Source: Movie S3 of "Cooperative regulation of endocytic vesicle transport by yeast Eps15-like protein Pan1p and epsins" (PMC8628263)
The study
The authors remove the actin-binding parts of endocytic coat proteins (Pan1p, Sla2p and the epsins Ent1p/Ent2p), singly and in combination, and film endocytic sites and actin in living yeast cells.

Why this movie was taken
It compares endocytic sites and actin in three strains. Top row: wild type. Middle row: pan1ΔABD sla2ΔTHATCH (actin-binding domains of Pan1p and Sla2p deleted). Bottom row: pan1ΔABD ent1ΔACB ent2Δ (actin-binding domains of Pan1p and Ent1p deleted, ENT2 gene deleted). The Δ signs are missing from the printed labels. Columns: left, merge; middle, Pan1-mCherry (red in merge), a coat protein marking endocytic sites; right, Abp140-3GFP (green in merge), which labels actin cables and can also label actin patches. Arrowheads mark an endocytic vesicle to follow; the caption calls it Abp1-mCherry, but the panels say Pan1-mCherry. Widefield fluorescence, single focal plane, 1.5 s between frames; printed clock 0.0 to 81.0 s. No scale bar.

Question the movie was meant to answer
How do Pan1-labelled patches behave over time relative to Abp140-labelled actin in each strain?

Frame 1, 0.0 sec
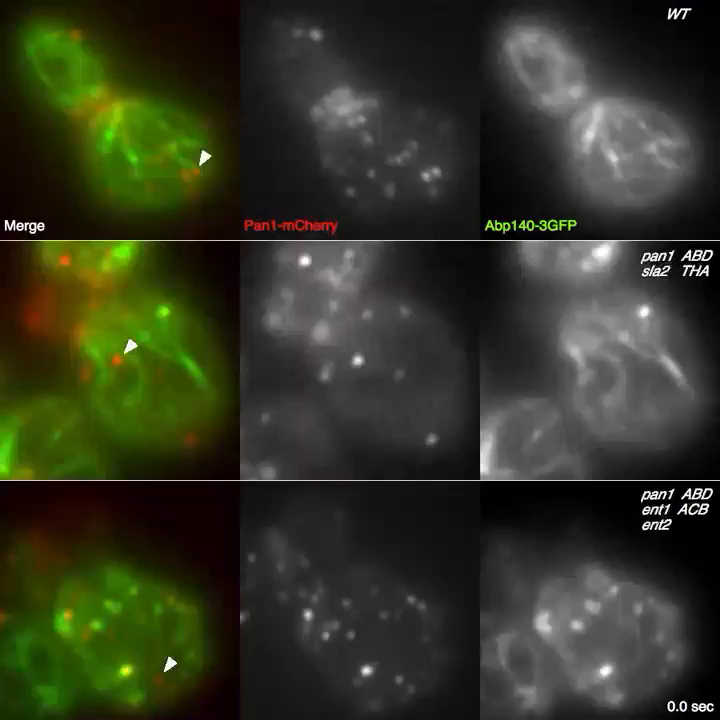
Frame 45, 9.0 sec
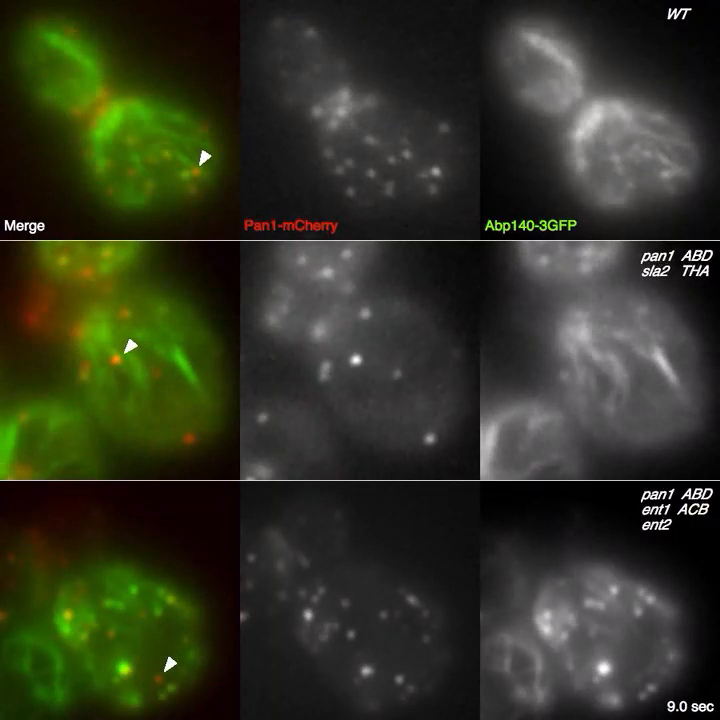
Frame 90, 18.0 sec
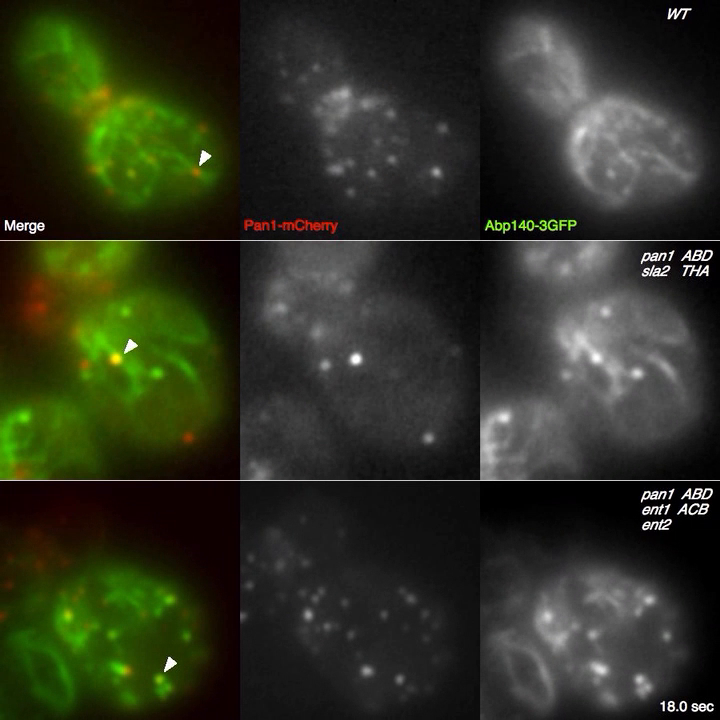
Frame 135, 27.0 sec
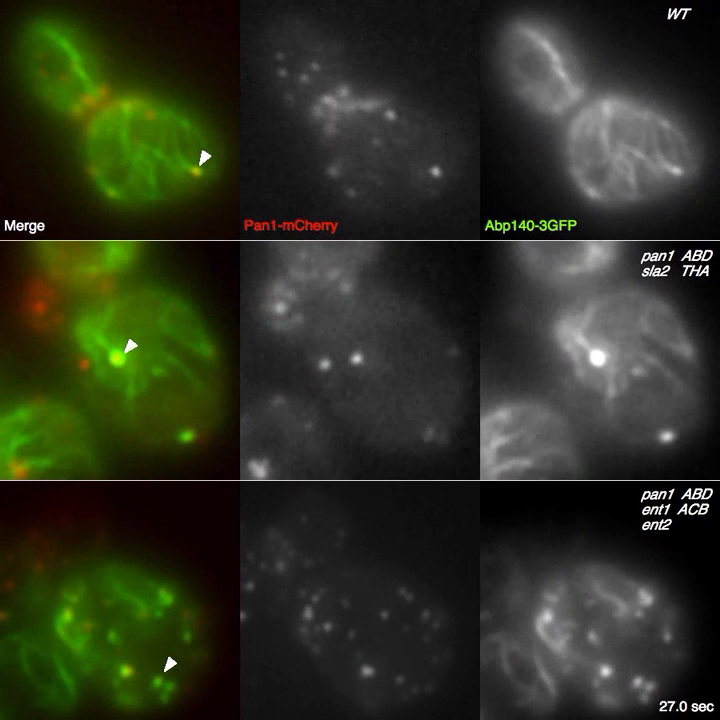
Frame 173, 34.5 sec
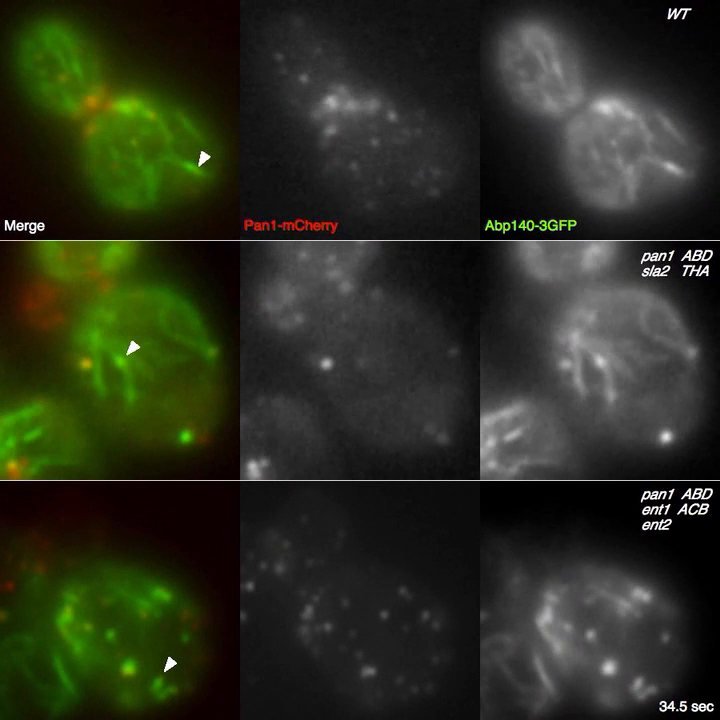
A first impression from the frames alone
Actin streak grows off a fixed coat and then shortens back onto it. Seen: Abp140 leans to one side at 9 s, forms a short streak by about 18-21 s and is compact on the unmoved Pan1 patch again by about 27 s. Known: Arp2/3 actin tails on non-motile coats are described for sla2Δ cells. This strain keeps the Sla2 THATCH domain. Inference: actin may slip off the coat when the Pan1 and epsin grips are missing, even with Sla2 THATCH present, and later disassemble from its far end. A second patch appearing and disappearing alongside would look similar.

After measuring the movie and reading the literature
Actin tail swings from a stuck endocytic site
At one endocytic site in a yeast mutant missing the actin grips of Pan1 and the epsins, an actin streak grows out of a stationary coat, swings around it and vanishes within about 15 seconds, a tail-like behaviour the source paper already describes for this strain.

The causal part of this finding fails to gain support, so it comes first. If losing the Pan1 and epsin grips makes actin slip off coats, one-sided actin should be much commoner in this mutant than in controls. By one fixed rule it appears at 7 of 8 hand-picked sites in the mutant, 4 of 8 in wild type and 2 of 5 in pan1 sla2. With one cell per strain, and cables passing over the control sites, that neither shows nor refutes the idea. Flow would need bleaching, which cannot be done here.

What is seen, at one site in one cell, is clear. The Pan1 coat stays fixed (SD 0.4 px, 9 to 25.5 s). Abp140, nearly concentric at first, shifts up to 6.7 px aside, stretches to 10.6 px and is compact again at 27 s. The ring around the coat reaches 216 against a median of 94, with no matching rise in Pan1. The colours were recorded simultaneously, so this is not a delay or alignment error.

The first reader's description needs correcting. There are two outgrowths, and the arm turns about 100 degrees, from up-left through left to down-left. In each, distant points peak later, consistent with polymer pushed out from the coat. Its end is a dimming along the arm, not a measured retraction from the tip.

A neighbour could explain part of it. Two faint Pan1 spots lie 15-18 px away, and the lower one probably adds to the last phase. Neither lies beneath the main leftward streak. A passing cable or a Pan1-free vesicle remains possible.

In the same genotype, each of the two other movies shows a streak on a near-fixed head: a lasting Abp140 taper in S2 and, by eye, an Abp1 patch that lengthens and rounds up in S1. Automatic shape in S1 did not separate strains, and neither movie has a coat channel.

The event is in the source paper: tail-like structures arise from the Pan1 patch, shorten and disappear, and most of those on Pan1-mCherry assemble and disassemble transiently. Fig. 5D boxes this very site, although its strip seems to follow another. The authors argue this is probably not sla2-type uncoupling. Their strain table shows no Sla2 change in the matching strain. The same lab earlier noted tails from non-motile sites in pan1-18TA cells lacking Sla2.

Only the second pulse and the swing go unmentioned in what was read. They rest on one crowded site, and repeat episodes also score in 2 of 8 wild-type sites. This is a lead of low interest.

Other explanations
1. A second patch alongside: about 18% for the 16.5-21 s streak. For: two faint Pan1 spots lie near, at (118,174), about 18 px up-left, and (115-116,201), about 15 px down-left; the second has its own Abp140 spot until about 36 s, so the down-left phase at 22.5-25.5 s is probably partly that neighbour. Against: neither lies under the tip of the 16.5-21 s streak, and the arm is continuous with the coat. A Pan1-free vesicle cannot be excluded.
2. An actin cable end swinging past: about 10%. For: Abp140 marks cables; the arm sweeps about 100 deg; wild-type sites with cables pass the same rule, 4 of 8. Against: the arm grows from the coat with a lag, and cables are weak in this strain (Fig. 5C).
3. Misregistration, drift or colour delay: under 2%. Both colours were taken at once through an image splitter; a fixed error could not go from 1 to 6.7 px and back while Pan1 stays put.
4. Saturation or compression: affects shape before 10.5 s; after that Abp140 touches 255 only at 16.5 s.

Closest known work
Nearest, opened: PMC8628263 (the source): same strain, label and event. Difference: its tails shorten after Pan1 has gone, here Pan1 persists. Left as new: only the second pulse and the swing, at one site.
PMC4775215 (same lab, 2016; passages opened): pan1-18TA sla2-null cells show 'elongated actin tails originating from non-motile endocytic sites seen in sla2-null (Kaksonen et al., 2003)'. Same form, but no Sla2 at all.
Kaksonen 2003 and Skruzny 2012: not opened; known here only through those two papers.
PMC6684269 (one passage), PMC9949000 (passages) and PMC4114835 (passages): opened; background only, no equivalent tail reported in the passages returned.

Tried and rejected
Automatic Pan1 tracks for tail frequency: linked printed lettering, not used. Offset and elongation at six site windows: other mutant windows reach 4.7-5.7 px offset, but a middle-row one reaches 6.0 px. Rule-based tail count: 7 of 8, 4 of 8, 2 of 5; does not establish a strain difference at these numbers; sites were hand-picked. Movie S1 shape tracks: no strain separation. S2 arrowheaded streak: contaminated by the arrowhead at 19.5-28.5 s. Far-end-first loss: not found. Searches gave no closer paper.

